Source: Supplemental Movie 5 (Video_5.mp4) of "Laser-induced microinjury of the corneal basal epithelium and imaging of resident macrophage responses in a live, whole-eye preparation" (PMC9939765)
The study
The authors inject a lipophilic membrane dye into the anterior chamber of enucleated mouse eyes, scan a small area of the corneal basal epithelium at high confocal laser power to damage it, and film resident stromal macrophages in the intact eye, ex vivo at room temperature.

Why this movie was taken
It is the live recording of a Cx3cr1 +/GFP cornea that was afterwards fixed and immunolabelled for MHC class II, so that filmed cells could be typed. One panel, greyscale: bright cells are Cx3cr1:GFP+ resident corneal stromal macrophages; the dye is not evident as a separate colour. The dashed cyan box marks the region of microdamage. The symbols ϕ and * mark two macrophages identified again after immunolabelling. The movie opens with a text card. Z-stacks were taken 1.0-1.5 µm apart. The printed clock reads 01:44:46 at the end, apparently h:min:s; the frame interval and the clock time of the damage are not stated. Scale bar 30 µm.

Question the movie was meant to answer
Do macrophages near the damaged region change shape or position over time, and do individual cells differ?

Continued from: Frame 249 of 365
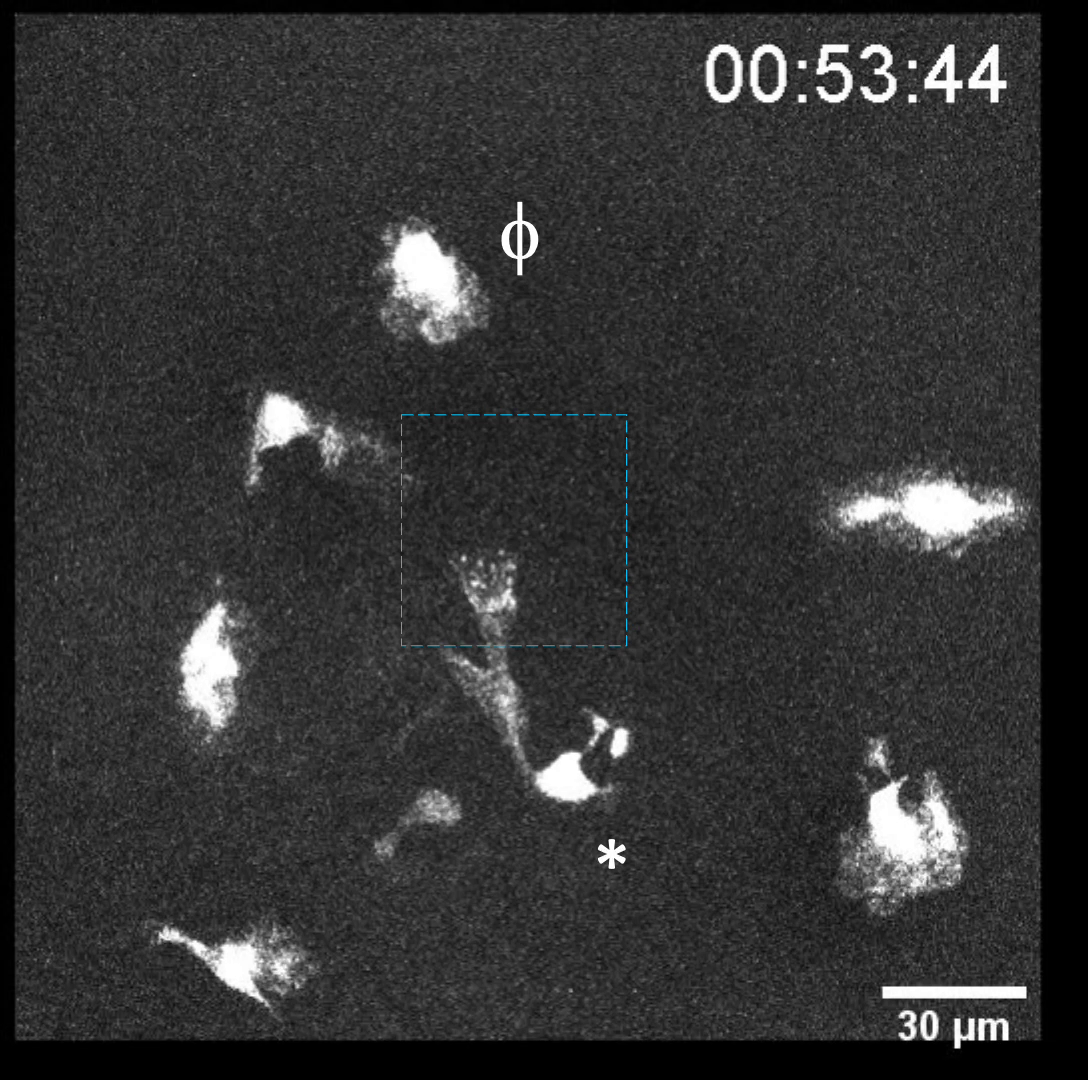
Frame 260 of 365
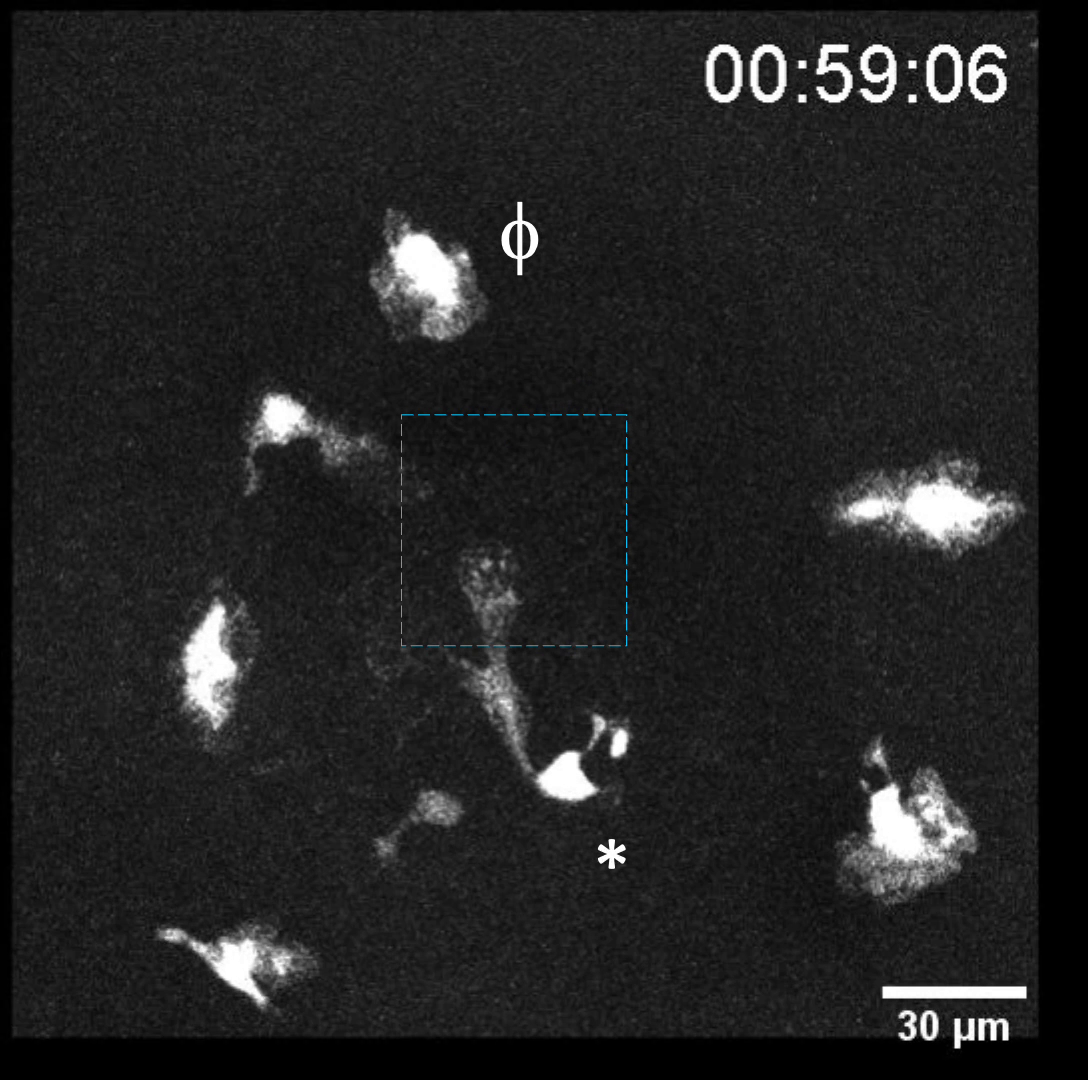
The * macrophage keeps its foothold in the damaged area while remodelling its tip. The front stays about 20 to 21 µm inside the box, but by 59 minutes the fan of separate fingers has rounded into a smoother, looped head with dimmer spots. The fingers probably folded back or were joined by a thin sheet of membrane, as when actin protrusions switch between spikes and ruffles. The spots could still be folds, finger ends or cargo. The sister branch fades at its end.

The neighbour's faint veil still reaches the box and now seems to enter it by a few micrometres, weakening my earlier reading of withdrawal; lower image noise after 53:44 may simply reveal it. The looped outlines outside the box corner are clear in both time steps, so they are probably real thin membrane, although their parent cell is still unknown. Meanwhile the background around the damage has become about 15% darker than distant stroma. Scattering by injured tissue or a local depth change could cause this, and either would also make nearby thin processes look weaker than they are.

Elsewhere, ϕ puts out a small lobe on the side away from the damage, the elongated distant cell broadens its fringe, and the lobed cell opens its side lobe into a folded, gapped veil. No body relocates, so undirected surveillance remains the likely explanation for these three cells.

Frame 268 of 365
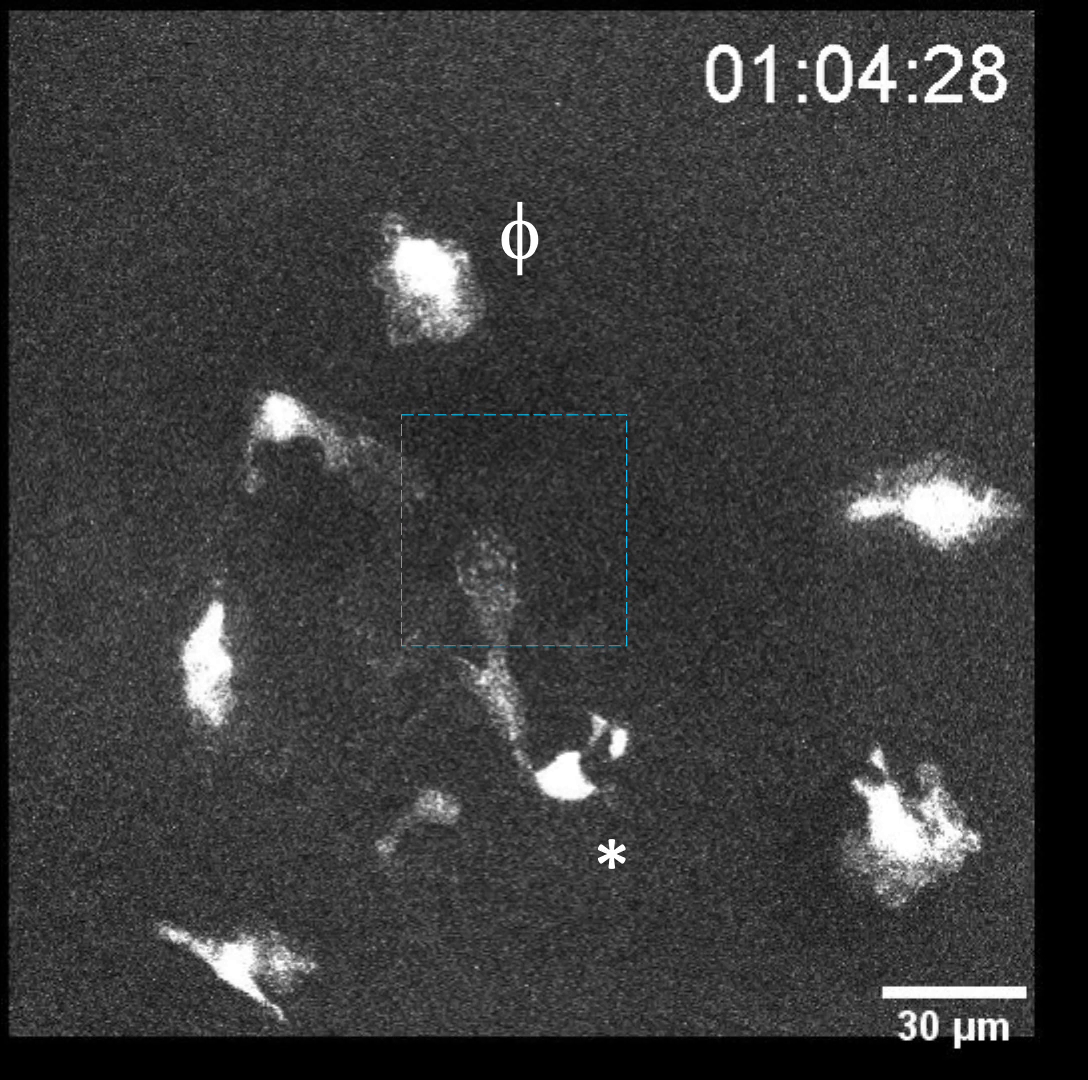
The \* macrophage edges deeper into the damaged area, so the stall since about 29 minutes was probably a pause in probing rather than a fixed barrier. Its front moves from about 21 to 25 µm inside the box, mostly after 01:01:47, as its rounded head lengthens into a mottled oval. The stalk and body stay put, so local actin-driven protrusion at the tip is the likely cause. The gain is small and the image has become noisier, so sustained advance needs later confirmation.

The neighbour's veil still enters the box by about 5 µm, which supports maintained contact with the damaged zone over withdrawal, although raised background may exaggerate its faint edge.

Away from the damage, the lobed cell reshapes its knobbed process into two short projections and deepens the cleft beside its side lobe. The elongated cell's fringe looks thinner, but added noise could hide faint membrane. ϕ only adjusts its fringe, and no body relocates, so the contrast with \* remains one of directed reach, not of motility.

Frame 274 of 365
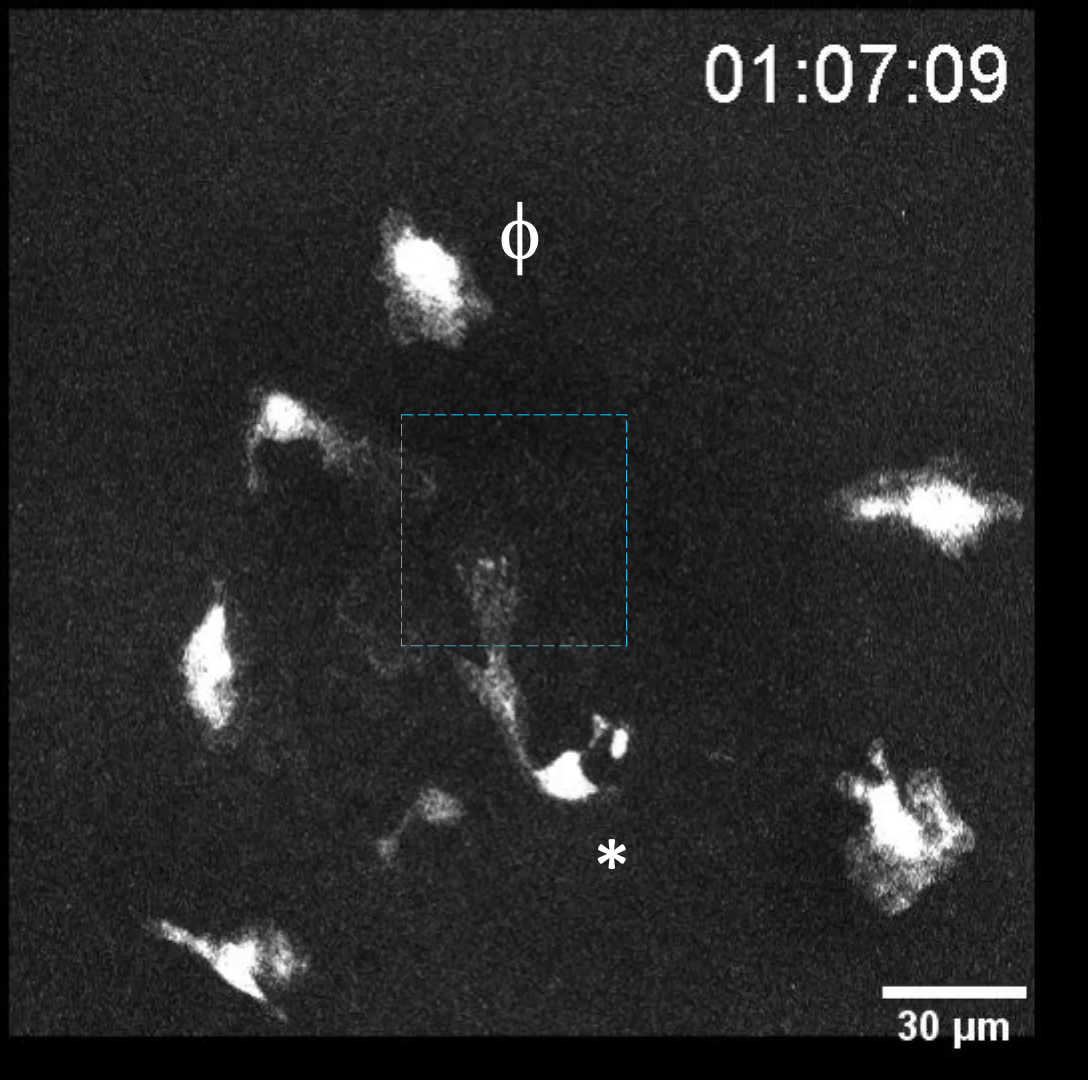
The \* macrophage draws its tip back a little instead of continuing inward: within one 2 min 41 s step, its front drops by about 3 µm, from about 25 to 22 µm inside the damaged area, still slightly beyond its earlier resting position. The oval head loses its rounded end and becomes a blunt, two-cornered edge, while stalk and body stay put. The advance I described at 01:04:28 was therefore partly given back, probably as local actin protrusion followed by retraction. A pair of bright spots stays about 17 µm inside the box while the margin moves, so the inner part of the head is steadier than its edge.

The neighbour keeps a small hooked tip about 6 µm inside the box, joined to its body by a fainter veil, so its contact with the damaged zone persists.

ϕ withdraws the knob on its far side and becomes more oblique without moving toward the damage. The lobed cell pushes out a short knob and folds its side lobe inward, narrowing the cleft. These cells again remodel in place, so \* differs in where its process is held, not in how fast it changes.

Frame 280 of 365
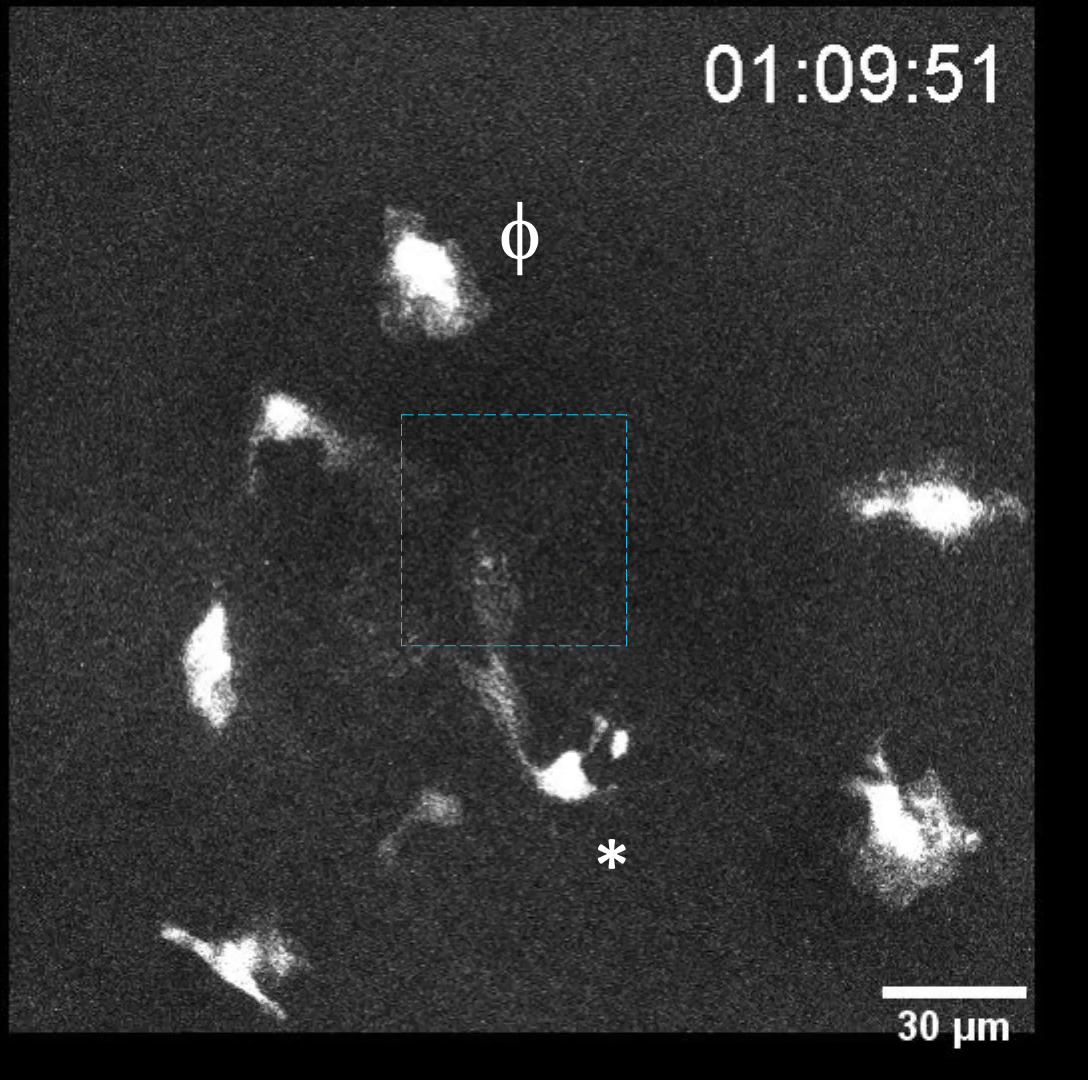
The \* macrophage keeps its process in the damaged area and regains the depth it had just lost. In this 2 min 41 s step, its blunt, two-cornered tip narrows while its front moves from about 22 to 25 µm inside the box, with a faint spike leading from one corner. A thin actin protrusion probably leads this small advance. The movement is only about 3 µm and the outer edge is faint, so it shows an active margin rather than a new phase of growth. The body and stalk stay put, while the sister prong shortens or fades.

The neighbour's hooked tip is no longer distinct inside the box. It may have withdrawn or be lost in noise, so the persistent contact I described is now uncertain.

Away from the damage, the lobed cell tapers one process, loses a bead from another, and pushes a small knob from its side lobe. ϕ squares off its fringe without advancing. Both fit undirected surveillance.

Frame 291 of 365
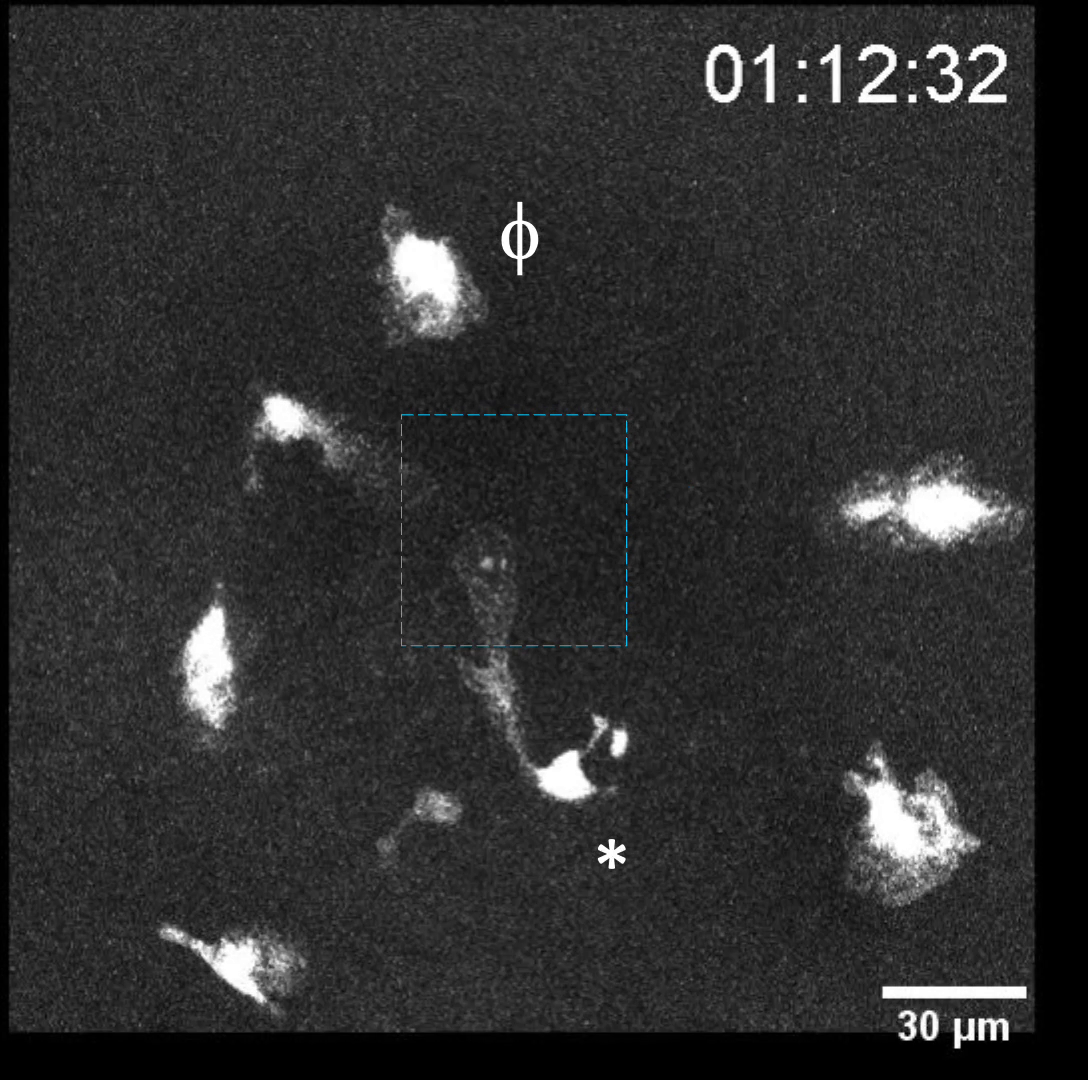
The \* macrophage refills its tip in the damaged area: within one 2 min 41 s step, the narrow end with its faint spike broadens into a rounded head, its front about 26 µm inside the box. The spike was therefore probably a thin probe that membrane and cytoplasm then followed. After the small withdrawal at 01:07:09, two consecutive steps now leave the front about 5 µm deeper than the position held until 59 minutes, so the process has made a modest real gain while body and stalk stay anchored. Two bright spots persist in the head near 18 µm inside the box, where they have sat since about 59 minutes; stable folds or cargo could both do this.

The neighbour's veil is clear again and enters the box by about 7 µm, so its apparent loss at 01:09:51 was probably noise or a brief thinning, not lasting withdrawal.

Away from the damage, the lobed cell draws its side knob into a point and splays its upper process, while the elongated distant cell's fringe looks fuller, perhaps partly because noise is lower. ϕ smooths its fringe without advancing, so directed reach still separates it from \*.

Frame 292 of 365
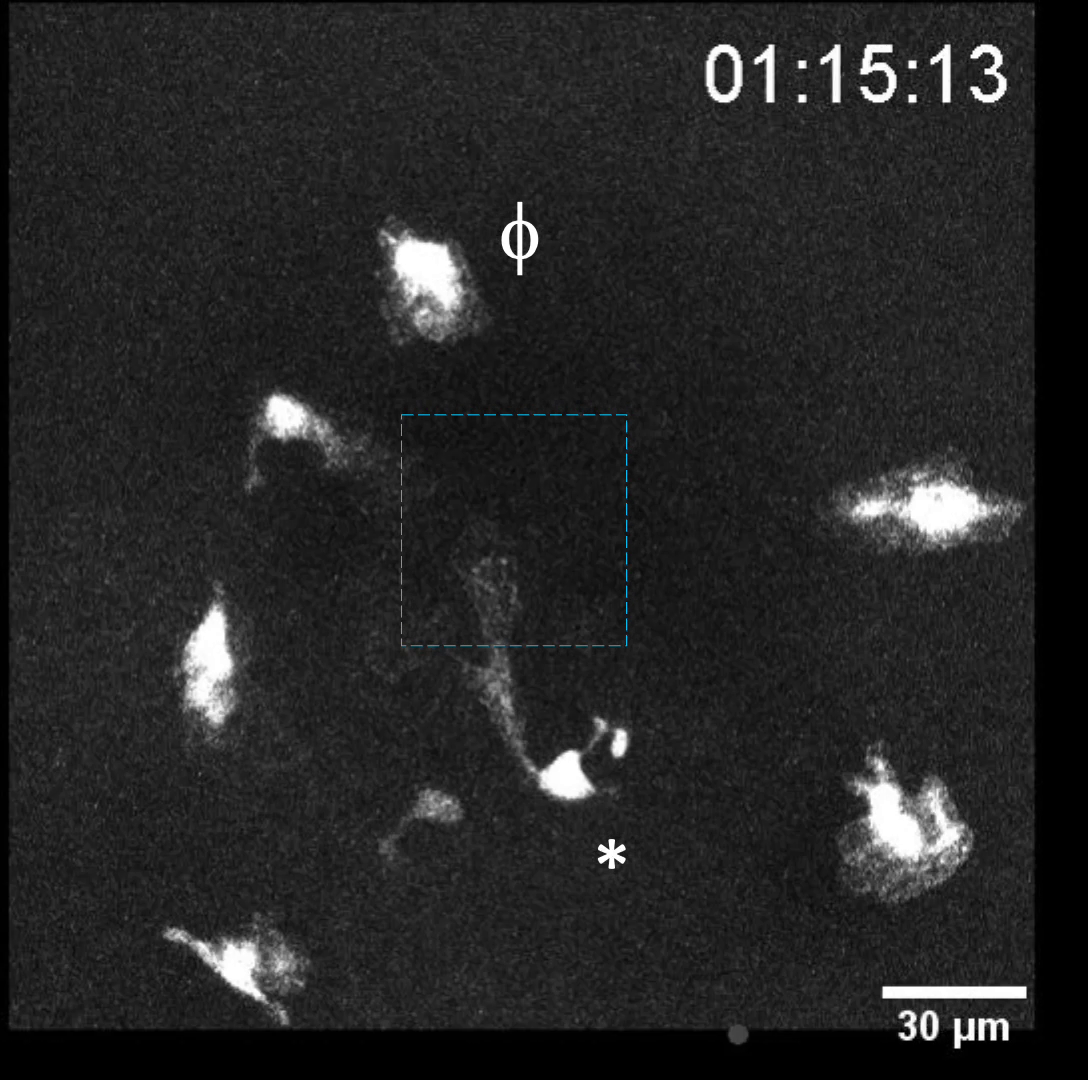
The \* macrophage thins the outer part of its tip rather than pulling it back: within this 2 min 41 s step, the brighter part of the head retreats from about 24 to 20 µm inside the damaged area, but a faint margin remains near 25 µm. Cytoplasm probably drained from the leading sheet while its membrane stayed in place, although a small depth shift could look the same. The two bright spots dim but stay near 18 µm, so they do not disappear with the outer head, and neither folds nor cargo can be excluded. Body and stalk stay anchored.

The neighbour's veil also dims inside the box, leaving a forked base outside it; the fainter image and the continuing darkening around the damage may exaggerate this loss.

Away from the damage, the lobed cell withdraws its pointed knob into a smooth, rounded margin and reopens the cleft beside its side lobe, while ϕ shortens its far-side projection by about 3 µm without advancing. Retraction of processes therefore also occurs well away from the damaged area.

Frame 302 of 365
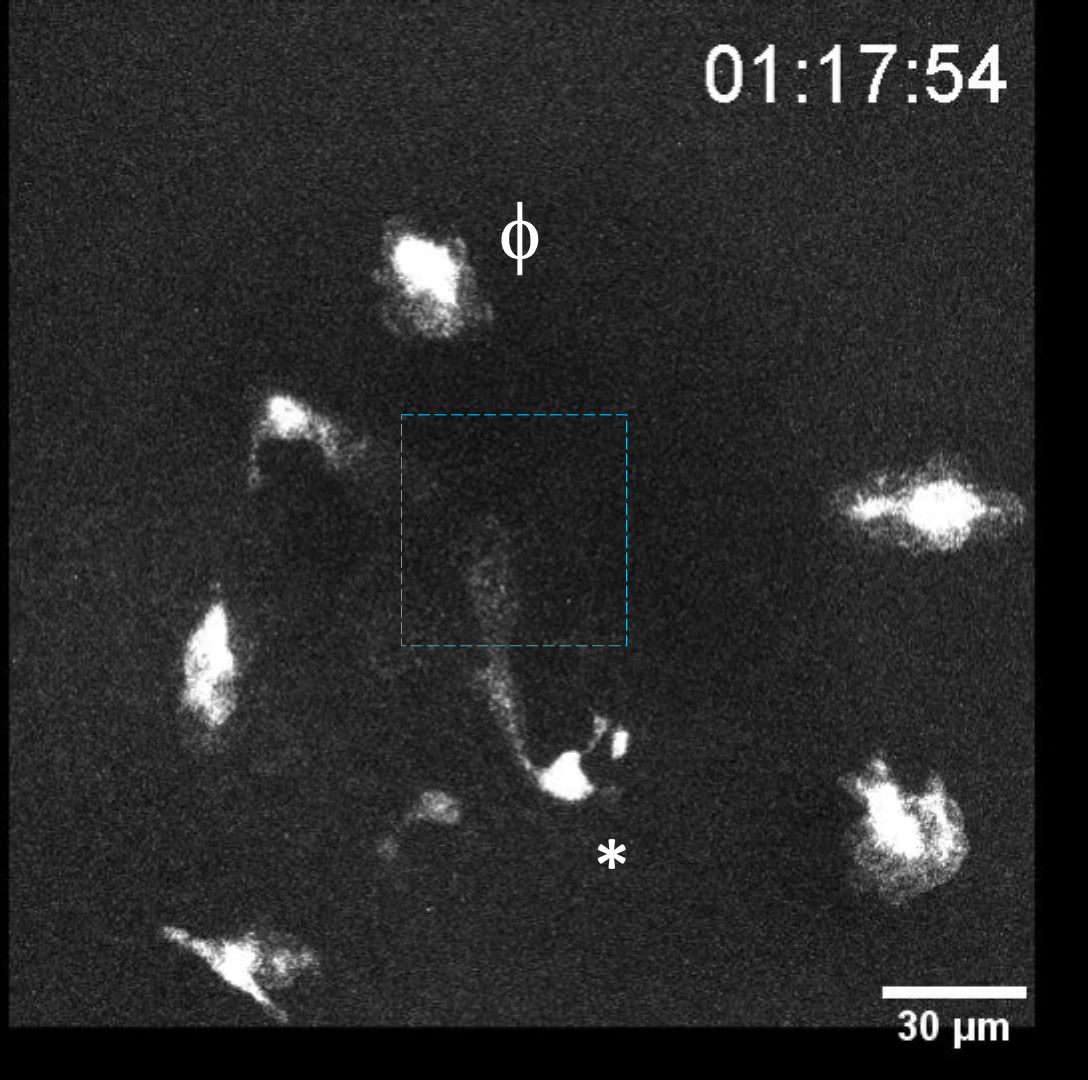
The \* macrophage keeps its reach deep in the damaged area: the faint margin left at the last step becomes a dim, tapering column whose front lies about 25 to 27 µm inside the box. The ragged outer part carries little cytoplasm, which fits a thin leading sheet or spike that is maintained rather than a new push. The short side prong on its stalk is almost lost, either drawn in or too thin to detect, while the body stays anchored.

The neighbour's veil breaks into faint patches toward the box, so its contact with the damaged zone is again unresolved. The background around the damage is now about a fifth darker than distant stroma, which makes any fading of thin membrane there hard to read as withdrawal.

Elsewhere, the lobed cell shortens its upper process by about 2 µm, draws in one flank and partly closes its cleft, becoming more compact. ϕ smooths its far-side projection into a broader fringe without advancing. With no body relocating, these changes still fit local surveillance, probably actin-driven, and only \* clearly maintains a long reach into the damage.

